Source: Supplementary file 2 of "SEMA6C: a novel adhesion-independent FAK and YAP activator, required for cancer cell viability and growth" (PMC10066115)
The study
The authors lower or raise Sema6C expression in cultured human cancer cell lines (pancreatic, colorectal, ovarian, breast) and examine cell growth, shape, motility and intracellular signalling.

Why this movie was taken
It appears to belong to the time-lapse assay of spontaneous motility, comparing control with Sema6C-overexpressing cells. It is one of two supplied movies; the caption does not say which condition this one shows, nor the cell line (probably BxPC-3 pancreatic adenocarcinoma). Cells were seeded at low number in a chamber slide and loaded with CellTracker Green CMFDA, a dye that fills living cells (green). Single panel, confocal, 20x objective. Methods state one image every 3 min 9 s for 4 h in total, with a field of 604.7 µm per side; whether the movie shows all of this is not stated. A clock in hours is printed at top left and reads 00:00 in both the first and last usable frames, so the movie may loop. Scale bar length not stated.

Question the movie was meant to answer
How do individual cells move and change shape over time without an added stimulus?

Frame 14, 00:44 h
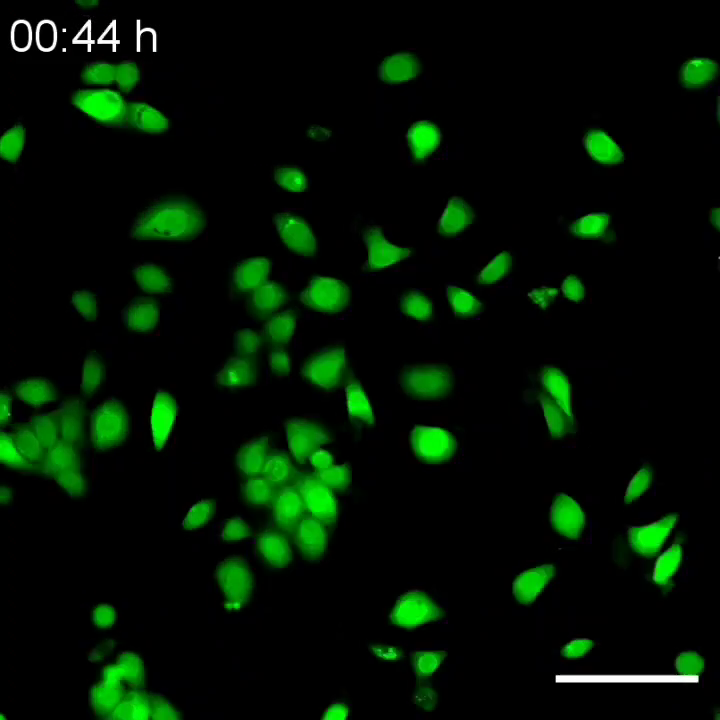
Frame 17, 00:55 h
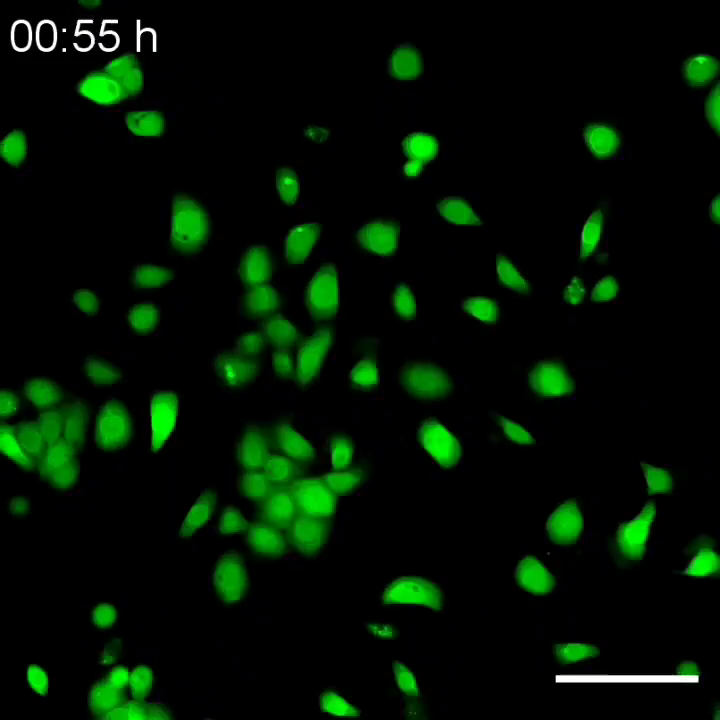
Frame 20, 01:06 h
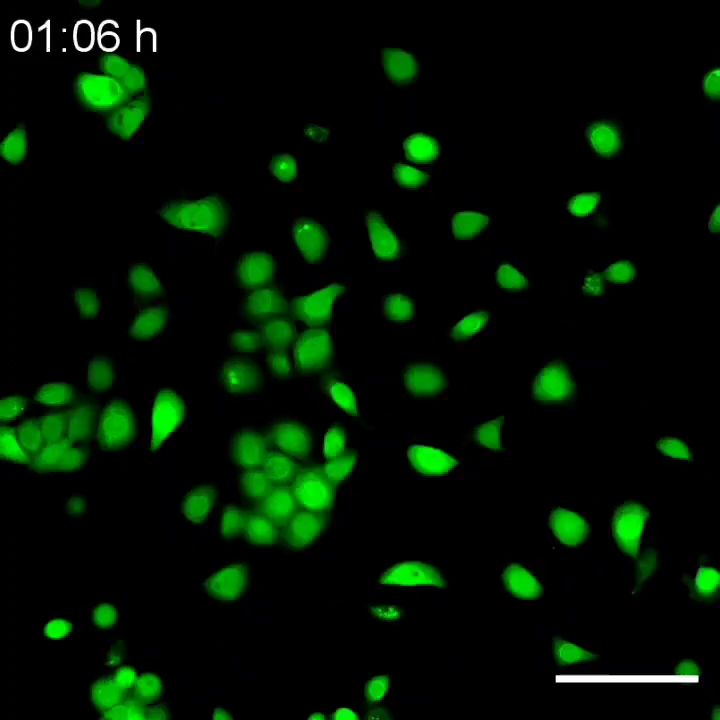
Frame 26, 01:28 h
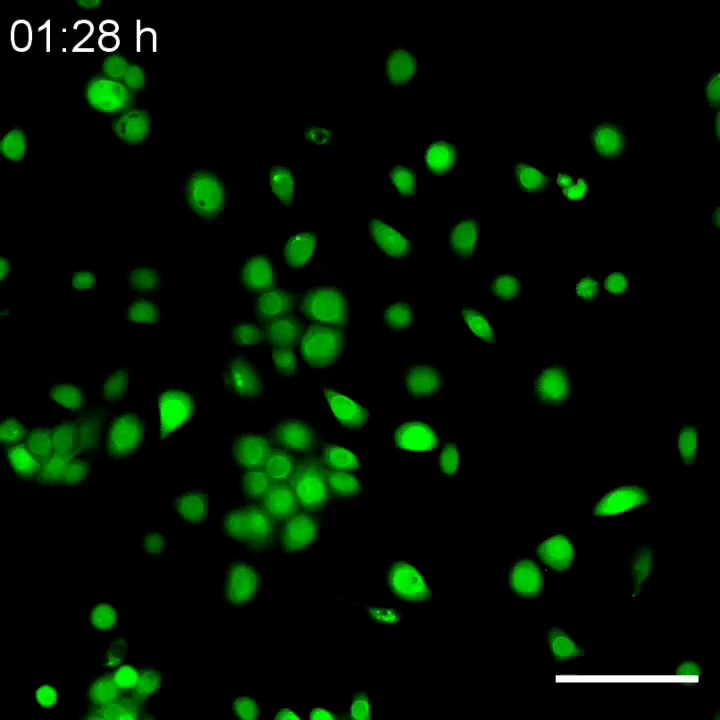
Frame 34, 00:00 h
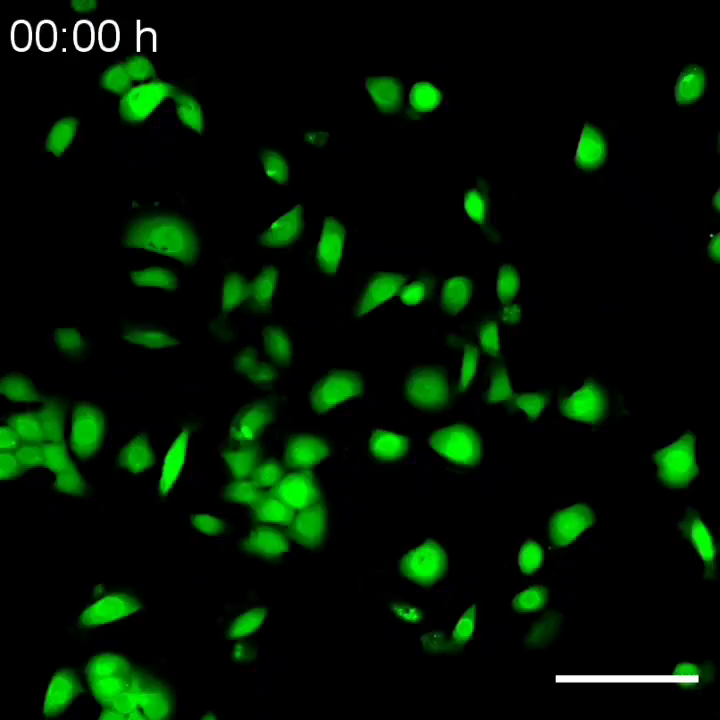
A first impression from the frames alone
A small, faint round body crosses a long distance almost straight, then stops near the central island. Seen: a dim round body, smaller than most cells, is near the left edge at 00:55. It appears progressively nearer the central island at 01:06, 01:17, 01:28 and 01:39, and at 01:50 has not visibly moved again. If these are one object and the full 604.7 µm field is shown, I estimate by eye a path of roughly 150 µm in 44 min, about 3 µm/min. That is several times the early free-cell step, at a time when the population is slowing. The notes do not mention it. Passive flow is the first alternative, but a round cell close to its path stays fixed and other loose-looking bodies do not share its direction. Inference: it could be an amoeboid, weakly adhesive cell, or a cell or fragment rolling and then sticking.

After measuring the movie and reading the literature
A lone round body glides fast, then stops
In one film of cultured cancer cells, a single small dim round body slides in from the edge, covers roughly 130 to 155 micrometres in 44 minutes without visibly changing shape, and then stops; whether it is loosely attached and carried along (our best guess) or moves itself could not be tested.

Most cells in this film, probably Sema6C-overexpressing BxPC-3 cells, crawl by changing shape. One body, seen once, in one of the paper's two movies, does not. It enters from the left edge at 00:44 and is the only small dim round segment in frames 17 to 29. It moves 57, 49, 47 and 43 px in successive 11-min intervals, then under 1 px: 154 µm net at the stated field, or 129 µm if the bar is 100 µm, at 3.1 to 3.7 µm/min. It ranks first of 360 overlapping four-step tracks, 183 px against a 99th percentile of 111. Drift is at most 3 px. So the first reader saw something real, with two corrections: the path has a sharp turn, and the stop rests on a single interval, since the file is 11 images played six times.

The cause is untested. There is no brightfield, tracer or 3-min sequence. The flow test that could be run went against a common current: among 58 other moving steps of isolated cells, 14 went its way and 16 the opposite way. Nor is any other round body carried: 16 of 16 such steps were 12.5 px or less. Attached cells cannot report flow, so a weak or local push on one loose body is still possible.

I still favour that, at about 50%. The body is round in every complete image, with no front, tail or bleb at this resolution, whereas 0 of 10 other fast steps were round at both ends. Its brightness rises 46% at the turn, outside the range of 40 fixed sites, and is constant at rest. I infer a change of height, as in a body not flat on the dish, though tile shading was not measured. About 3.5 acquisition cycles are hidden in each step.

Active movement is the main rival, about 25%. BxPC-3 cells move round and without protrusions in 3D collagen, but stable-bleb zebrafish cells did not migrate on adhesive 2D substrates until confined, and this is an open dish. A motile fragment of blebbisome size is possible (about 12%).

The paper pools 50 cells per sample. Suppl. Figs 7 and 8 and main Fig. 3, all opened, show no such body and describe overexpressing cells as elongated. Its two speed plots disagree: the body is ordinary on the curve and about three times the top whisker of the box plot.

One unrepeated body of untested cause is a minor finding. The original 3-min images with brightfield would settle it.

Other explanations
1. Active amoeboid, low-adhesion movement of a small rounded cell, about 25%. For: persistence, turn, abrupt halt, no shared direction (14 with, 16 against, of 58). BxPC-3 can move round and without protrusions in 3D collagen (PMC7281339). Against: no polarity or bleb visible in 6 of 6 complete images; open 2D dish. Zebrafish stable-bleb cells did not migrate on adhesive 2D substrates until confined (PMC4328143). Missing test: 3-min brightfield.
2. Motile fragment such as a blebbisome, about 12%. For: diameter 11-14.5 µm lies within the reported average of about 10 and maximum of 20 µm, and independent motility is reported. Against: no blebbing, no nuclear marker, origin outside the field, no published speed found in the passages read.
3. Broad current carrying all loose material, about 5%: no common direction and other round segments stay put (16 of 16 steps), though they may be attached.
4. Identity swap, drift or stitching, under 5%: unique segment, drift 3 px or less. Sliced cells show a seam near x = 232 in f5 and f8; the path ends at x = 195. My seam finder did not isolate it.
Remainder: undetermined, e.g. a contaminating leukocyte-like cell; not tested.

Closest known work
PMC7281339 (opened, passages), nearest: BxPC-3 move singly in a round, protrusion-free amoeboid mode. Same: round shape and probable cell line. Differs: 3D collagen, shown to be active. Left as new, only if this body is active: the same on an open 2D dish, n = 1.
PMC11906356 (opened, passages): blebbisomes, same size range and independent motion; blebbing and lack of a nucleus are shown there, untestable here.
PMC4328143 (opened, passages): stable-bleb zebrafish cells, 17 µm/min under confinement, pear-shaped, did not migrate on adhesive 2D substrates; differs in shape, speed and setting, and speaks against unconfined amoeboid migration.
PMC5363831 (opened, passages): bleb-forming colon cancer cells LS174T; passages read concern actin in blebs, no comparable track found.
PMC8910270 (not opened; search result only): Sema6C and proliferation.
Searches for passive displacement of loose cells found no matching paper, so passive carriage rests on general culture knowledge.

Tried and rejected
Loops as replicates: rejected.
Stage drift: rejected, 3 px or less.
Identity swap: unlikely.
Tile seam as cause: seam lies off the path; the gradient seam finder failed and counts for nothing.
Chance extreme of normal crawling: unlikely for four steps in a row and for a round shape (0 of 10 other fast steps round at both ends), though single large steps do occur.
Broad common flow: tested and not found, 14 with and 16 against of 58 movers. This counts against the passive reading and I lowered it from 60% to 50%.
Other round bodies being carried: none, 16 of 16 steps 12.5 px or less. Also against the passive reading.
Docking on the island as the reason for stopping: not supported, 23-26 px gap.
MOESM1 step statistics: unreliable, islands merged into segments up to 25,000 px; absence judged by eye and by the small-segment list.
My first version called the verdict 'partly supported'; cause is untested, so it is now 'cannot tell'.

